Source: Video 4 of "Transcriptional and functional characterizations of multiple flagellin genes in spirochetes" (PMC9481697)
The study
The authors study the oral spirochete Treponema denticola, which has periplasmic flagella lying between the outer membrane and the cell cylinder. The filaments contain the sheath protein FlaA and the core proteins FlaB1, FlaB2 and FlaB3. They replaced each gene in turn with an erythromycin resistance marker and examined the mutants' motility and flagella.

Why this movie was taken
It is one of five videos of live cells under dark-field microscopy, which appear to cover wild type and the four single mutants (ΔflaA, ΔflaB1, ΔflaB2, ΔflaB3). The video has no descriptive caption; if the order follows the text, this is ΔflaB2, but the strain is not certain. There is no fluorescent marker: cells appear bright on black because they scatter light. Single panel; the printed X and Y axes are each marked 30 µm. For tracking, the paper recorded cells in 1% methylcellulose for up to 30 s; this clip probably comes from such a recording, but that is not stated. No clock is printed and the frame interval is not given.

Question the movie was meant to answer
How do individual cells of this strain behave over time, and do they change position, orientation or shape?

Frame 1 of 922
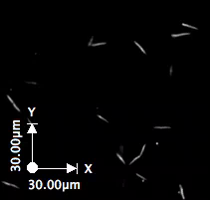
Each *Treponema denticola* cell is a long, flexible cylinder driven from inside its own envelope. Motors near both poles turn flagellar filaments that lie in the periplasm, wrapped around the cell cylinder beneath the outer membrane. In spirochetes generally, these filaments push against the cylinder, so the whole body rolls, bends and, in a viscous gel, advances by screwing through it. Filament stiffness and shape depend on a FlaB core and FlaA sheath, so losing one flagellin tests how much that protein contributes to thrust and perhaps cell form. This strain may be ΔflaB2, but that is unconfirmed.

At the start, the cells are sparse and mostly separate, so each could move largely unhindered by neighbours. Most are slender rods roughly 7–12 µm long, with slight undulations in some; dark-field scatter shows the body outline but cannot resolve the flagella. One longer cell, about 17 µm, is kinked near its middle, which could be a flexed cell, a dividing pair still joined, or two cells touching end to end. Fainter cells probably lie out of focus or tilted. Orientations are mixed, with no shared alignment. One frame cannot reveal whether any motors are turning; rolling, flexing or displacement must be judged from later frames.

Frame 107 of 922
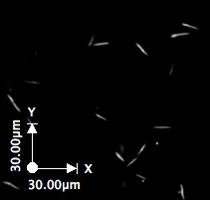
Several cells are generating thrust and creeping along their own long axes. Four or five singles slide about 1–2 µm lengthwise with little turning and in different directions, while a cell lying crosswise and a nearby particle stay put. That rules out shared drift and makes passive diffusion an unlikely cause, so periplasmic filaments are probably still rotating in the movers. The stationary cells are not idle either. The crosswise cell's end nearest the kinked cell swings about 0.3 µm from side to side and brightens about every 46 frames, while its other end holds still; a second stationary cell at the field's edge does the same at one end in roughly 30 frames. The nearby particle shows no such cycle, so these ends are probably gyrating, turned by filaments anchored at that pole without giving net thrust.

The long kinked cell first straightens, then its middle dims, and a gap opens as one half backs away by about 1.5 µm while the other's outer tip stays nearly in place. This weakens the single-flexed-cell reading. The halves are each about 8 µm, like the neighbours, so they could be daughters pulled apart by motility after septation. Two touching cells sliding apart would look the same, and a faint link could remain.

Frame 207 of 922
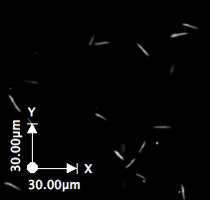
The paired cells are now pulling apart as two independent swimmers. The gap between their facing tips widens steadily from about 3 to 5 µm, with each cell sliding outward by roughly 1–1.5 µm along its own axis and the upper one also turning by several degrees. Previously only one backed away, so each body probably has its own working periplasmic motors. No bridge is visible, which weakens the linked-cell idea, although dark-field could miss a thin membrane tether. Recently separated daughters remain likely, but two touching neighbours are not excluded.

The bright cell beside the pair, and two or three more distant singles, also creep lengthwise by about 1 µm in different directions, while the crosswise cell and nearby particle barely move. This slow, unequal motion fits weak or partly cancelling thrust from the two cell ends; the frames cannot tell that from gel drag. The movers keep nearly straight bodies and show no large flexing or obvious reversal.

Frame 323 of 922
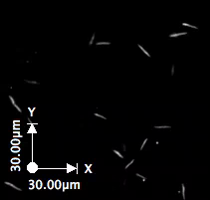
The paired cells keep swimming apart, but unequally. The upper cell advances about 2 µm along its axis while the lower backs off by just under 1 µm, widening the gap from about 5 to 8 µm. Both hold their direction with no visible reversal, so each probably has net thrust biased toward one pole, and a tether still joining them is now unlikely.

The upper cell also bows and straightens as it goes, and its partner's slight waviness changes. Small shape changes like these could come from filaments rotating against the flexible cylinder, or from a curved body rolling; the frames cannot separate the two. The bright neighbour turns by nearly 10° and dims, probably tilting out of focus.

At the far left, a long cell of about 13 µm becomes kinked near its middle. It may be flexing or have a compliant division site, but no gap has opened. Other singles creep 0.5–1 µm in different directions, while the crosswise cell and the particle beside it barely move, again arguing against shared drift.

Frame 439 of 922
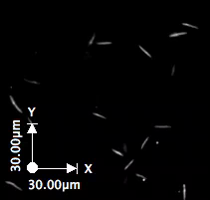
The cells keep changing shape without gaining much ground, so their internal drive appears stronger than their net thrust. The separated upper cell takes on a slight S-shape, straightens, bows, straightens and bows again while advancing only about 1 µm. Its partner backs off by little more than 0.5 µm, so the gap grows only to about 9 µm. Recurring bends fit periplasmic filaments turning against a flexible cylinder, or a curved body rolling past the viewer. Poor grip on the medium or opposing polar motors could explain the low gain; the frames cannot separate these.

The long cell at the far left loses its kink and becomes a smooth bow, with no gap. This favours reversible flexing over an imminent split, though a division site could still be present.

The pair's bright neighbour turns about 8° while sliding nearly 1 µm, and a few distant singles creep 0.5–1 µm without obvious reversal. The crosswise cell stays in place, yet its end facing the pair swings about 0.3 µm from side to side every 46–56 frames. The swing and the brightening are out of step, as expected if the end circles in and out of focus rather than flapping in one plane. Its far end scarcely moves, so motor activity here turns one pole without carrying the cell.

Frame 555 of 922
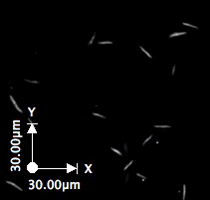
The separated upper cell now turns its shape changes into real progress. It swings about 13° over the first two-thirds of the interval while already advancing, and covers roughly 2.5 µm in all, compared with only about 1 µm before. It changes between bowed, straighter and slightly wavy as it goes. The same motors may be gripping the medium better, or the two poles may be opposing each other less; a bend passing the leading end could also have steered it. Its partner backs off by about 0.7 µm, so the gap grows to around 12–13 µm, mostly through one cell's thrust.

The bright neighbour also slides about 1 µm, backing away from the pair and turning briefly along the way. Other singles creep by 1 µm or less. The long cell at the far left shifts between bowed and mildly kinked without a gap, supporting flexing in place. The crosswise cell and nearby particle hold position, so the movers are not simply drifting. The crosswise cell nevertheless keeps gyrating at one end, about once every 50 frames, so a turning motor alone does not move a cell. Cells of one strain thus differ widely in net thrust, with no clear reversals.

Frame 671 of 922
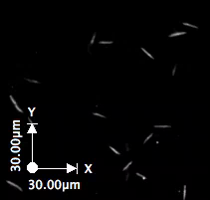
The swimmers are still generating weak net thrust, but none covers much ground. The separated upper cell slows to about 1 µm, after roughly 2.5 µm last time. It swings steeper by some 8° before relaxing back with a slight wave, so its last advance was a burst rather than a lasting gear change. Its partner backs off by a little over 0.5 µm and the gap reaches about 14 µm. Intermittent grip on the medium or shifting balance between the poles could explain this; speed alone cannot tell which.

The bright neighbour and a distant single near the top each slide over 1 µm in roughly opposite directions, while the crosswise cell stays put. The long far-left cell kinks again without splitting, further supporting reversible flexing. At the field's edge, the other stationary cell still gyrates at one end, but each turn now takes about 50–65 frames, roughly twice as long as early on. That end's motors may be slowing or meeting more drag.

A small particle beside the lowest cell of the group moves about 1 µm onto that cell's tip, mostly between frames 600 and 640, although the cell barely shifts. It also lay close to this tip in the first frames and then moved off, so the approach alone is weak evidence of adhesion to the outer membrane; diffusion or overlap at different depths would look the same.

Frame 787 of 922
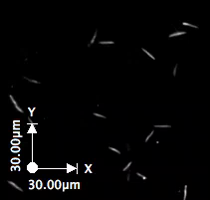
The separated upper cell is still among the stronger swimmers, and its thrust comes in bursts. It advances about 0.6 µm at once, gains only about 0.3 µm over the next 90 frames, then about 0.4 µm in the last ten as its body takes on a slight S-shape. That pattern supports intermittent grip or a shifting balance between its poles, with rotating filaments probably still deforming the cylinder. It is now within about 3 µm of the crosswise cell, with no contact. Its partner moves only about 0.3 µm, so the gap, now about 16 µm, grows mainly through the upper cell's advance.

The distant single near the top keeps pace, sliding about 1 µm along its axis at a steadier rate. The bright neighbour turns about 8° early, largely holds that heading and later bows, with little net travel. It can therefore flex and reorient without useful thrust. One single in mid-field slips back by about 0.4 µm, too little to tell reversed thrust from passive jitter, and the far-left cell stays mildly kinked and unsplit. The stationary cell at the edge still circles at one end, taking over 70 frames per turn.

The particle remains at the lowest cell's tip throughout, modestly favouring adhesion over chance overlap, but the cell moves too little to test whether it carries the particle.

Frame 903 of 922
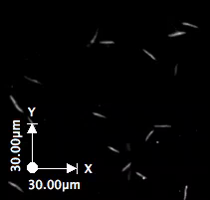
The separated upper cell finishes its last burst and then stalls, but its body is still being deformed. It gains about 0.3 µm in the first 15 frames and almost nothing afterwards, as its S-shape straightens and then becomes a bow. Since it remains about 2.5–3 µm from the crosswise cell with no contact visible, collision does not explain the stall. Filaments may still be turning without enough grip or polar bias to produce thrust, though a curved body rolling in place could look similar. Its partner instead backs off by about 0.8 µm, so the gap reaches roughly 18 µm.

The bright neighbour straightens and retreats by nearly 1 µm, and a distant single advances about 0.8 µm along its axis; the crosswise cell and isolated particle stay put. The crosswise cell's near end still brightens and fades about every 60 frames, now with almost no sideways swing, so its gyration has become shallower. The edge cell's end takes nearly 90 frames per turn. The far-left cell's kink smooths into a bow without splitting, again favouring reversible flexing.

The particle stays on the lowest cell's tip, which shows beyond it in some frames and not in others. This is too small and irregular to indicate sliding along the surface. Overall, these cells flex, circle and reorient readily but translate weakly and unevenly; without a wild-type comparison, this cannot be assigned to a flagellin.

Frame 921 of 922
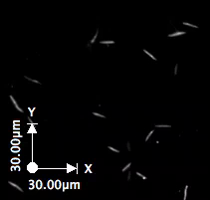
Over this short final stretch the cells hold position, and their remaining activity shows as small flexes and circling ends. The distant singles, including the one that had slid steadily along its axis, gain no more than about 0.15 µm, which is close to the measurement limit. The separated upper cell stays stalled about 3 µm from the crosswise cell, with its gap to the partner still near 18 µm, so no new burst begins.

The long far-left cell goes from a smooth bow back to a mild kink without parting. The bend recurring near mid-body suggests a more compliant site there, possibly a future septum, but no division is seen.

The crosswise cell's near tip fades while its far tip stays fixed. The same end has brightened and faded at regular intervals since the start, so this is most simply the dim phase of its gyration rather than a lasting tilt or a swim. Across the movie, then, motors keep turning and bending cells more reliably than they move them, with only slight back-steps and no clear reversals; linking that to a flagellin needs a confirmed wild-type comparison.

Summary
*Treponema denticola* swims by turning periplasmic filaments against a flexible cell cylinder, so one motor system both deforms and propels the body. It commonly has two filaments anchored at each end, overlapping at mid-cell [PMC6930189]. No clock is available, so times are frame numbers. The movie shows slow, unequal movement without resolving the filaments.

At frame 1, a kinked body about 17 µm long lay among separate cells. By frame 107 its halves had parted; the gap reached about 5 µm by frame 207, 12–13 µm by 555, and 18 µm by 903–921. The upper half moved about 10 µm in bursts, strongest at 207–323 and 439–555, then stalled after about 800. Its partner moved about 7 µm the other way. The bright neighbour moved about 7 µm and turned over 20°; a distant single slid about 8 µm along its axis. These cells moved almost wholly along their own axes and kept going the same way, which fits propulsion better than diffusion. The crosswise cell shifted only about 1 µm, matching the particle beside it, so that was drift. It was not idle: one end gyrated about every 45–60 frames all through. A second stationary cell at the edge did the same, slowing from about 28 to 88 frames per turn.

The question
The movie answers partly. Individual cells do change position, as frames 1, 207, 555 and 921 show: several creep roughly 5–10 µm, while others barely move. Cells also change orientation, notably the bright neighbour and, between frames 439 and 555, the separated upper cell. Shape changes are modest and mostly reversible: the far-left cell alternates between bowed and kinked from frame 323 to 921 without dividing, though its overall bow deepens until about frame 600 and then persists, and the upper cell passes through S-shapes and bows. No clear reversals were seen, only back-steps under 0.5 µm.

Gyration of whole cell ends is visible, so motors work in at least two cells that go nowhere. Speeds in real time and filament rotation itself cannot be established. The strain is unconfirmed. In the paper's Video 1, perhaps wild type, some cells travel 20–40 µm in a similar number of frames, against about 10 µm at most here. That suggests weak swimming, but the unconfirmed labels and unknown frame times prevent assigning a flagellin-specific defect.

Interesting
1. Stationary cells gyrate at one end. Side swing and brightness vary out of step, as in circling; the opposite end and the particle show no matching cycle. Symmetrically shaped *Leptospira* cells also rotate without net migration [PMC8837006], so opposed poles are one explanation; sticking of the quiet end is another. Confidence is high in the cycle, moderate in gyration, low in the cause. If the clip lasts about 30 s, the rate is about 1 Hz or less, whereas most cells of a motile *T. denticola* strain rotated above 5 Hz in another study [PMC9231711]; the medium may differ. Test: time-stamped, faster imaging of both ends in each strain.

2. Two touching pairs separate. Besides the kinked body, a V-shaped pair near the top has a gap of about 3 µm by frame 207 and 5.5–6 µm by 555, mostly because one member slides away. Motility may help pull daughters apart after septation, but chance contact is possible. Confidence in separation is high, in sibling origin low to moderate. Test: follow cells from septation with a membrane dye, comparing motor-dead mutants.

3. Three faint, out-of-focus cells all shift 2–4 µm the same way, two of them plainly sideways. A slow flow at another depth explains this better than tilted swimming, and it limits the no-drift argument to the focal plane near the stationary cells and particle. Confidence is moderate. Test: track beads and cells in three dimensions.

4. A particle settles on the lowest cell's tip by about frame 640 and remains there, after earlier lying close and moving off. It may adhere to the outer membrane, or merely overlap. Confidence in adhesion is low. Test: optically trap beads on cells, with and without surface adhesins.

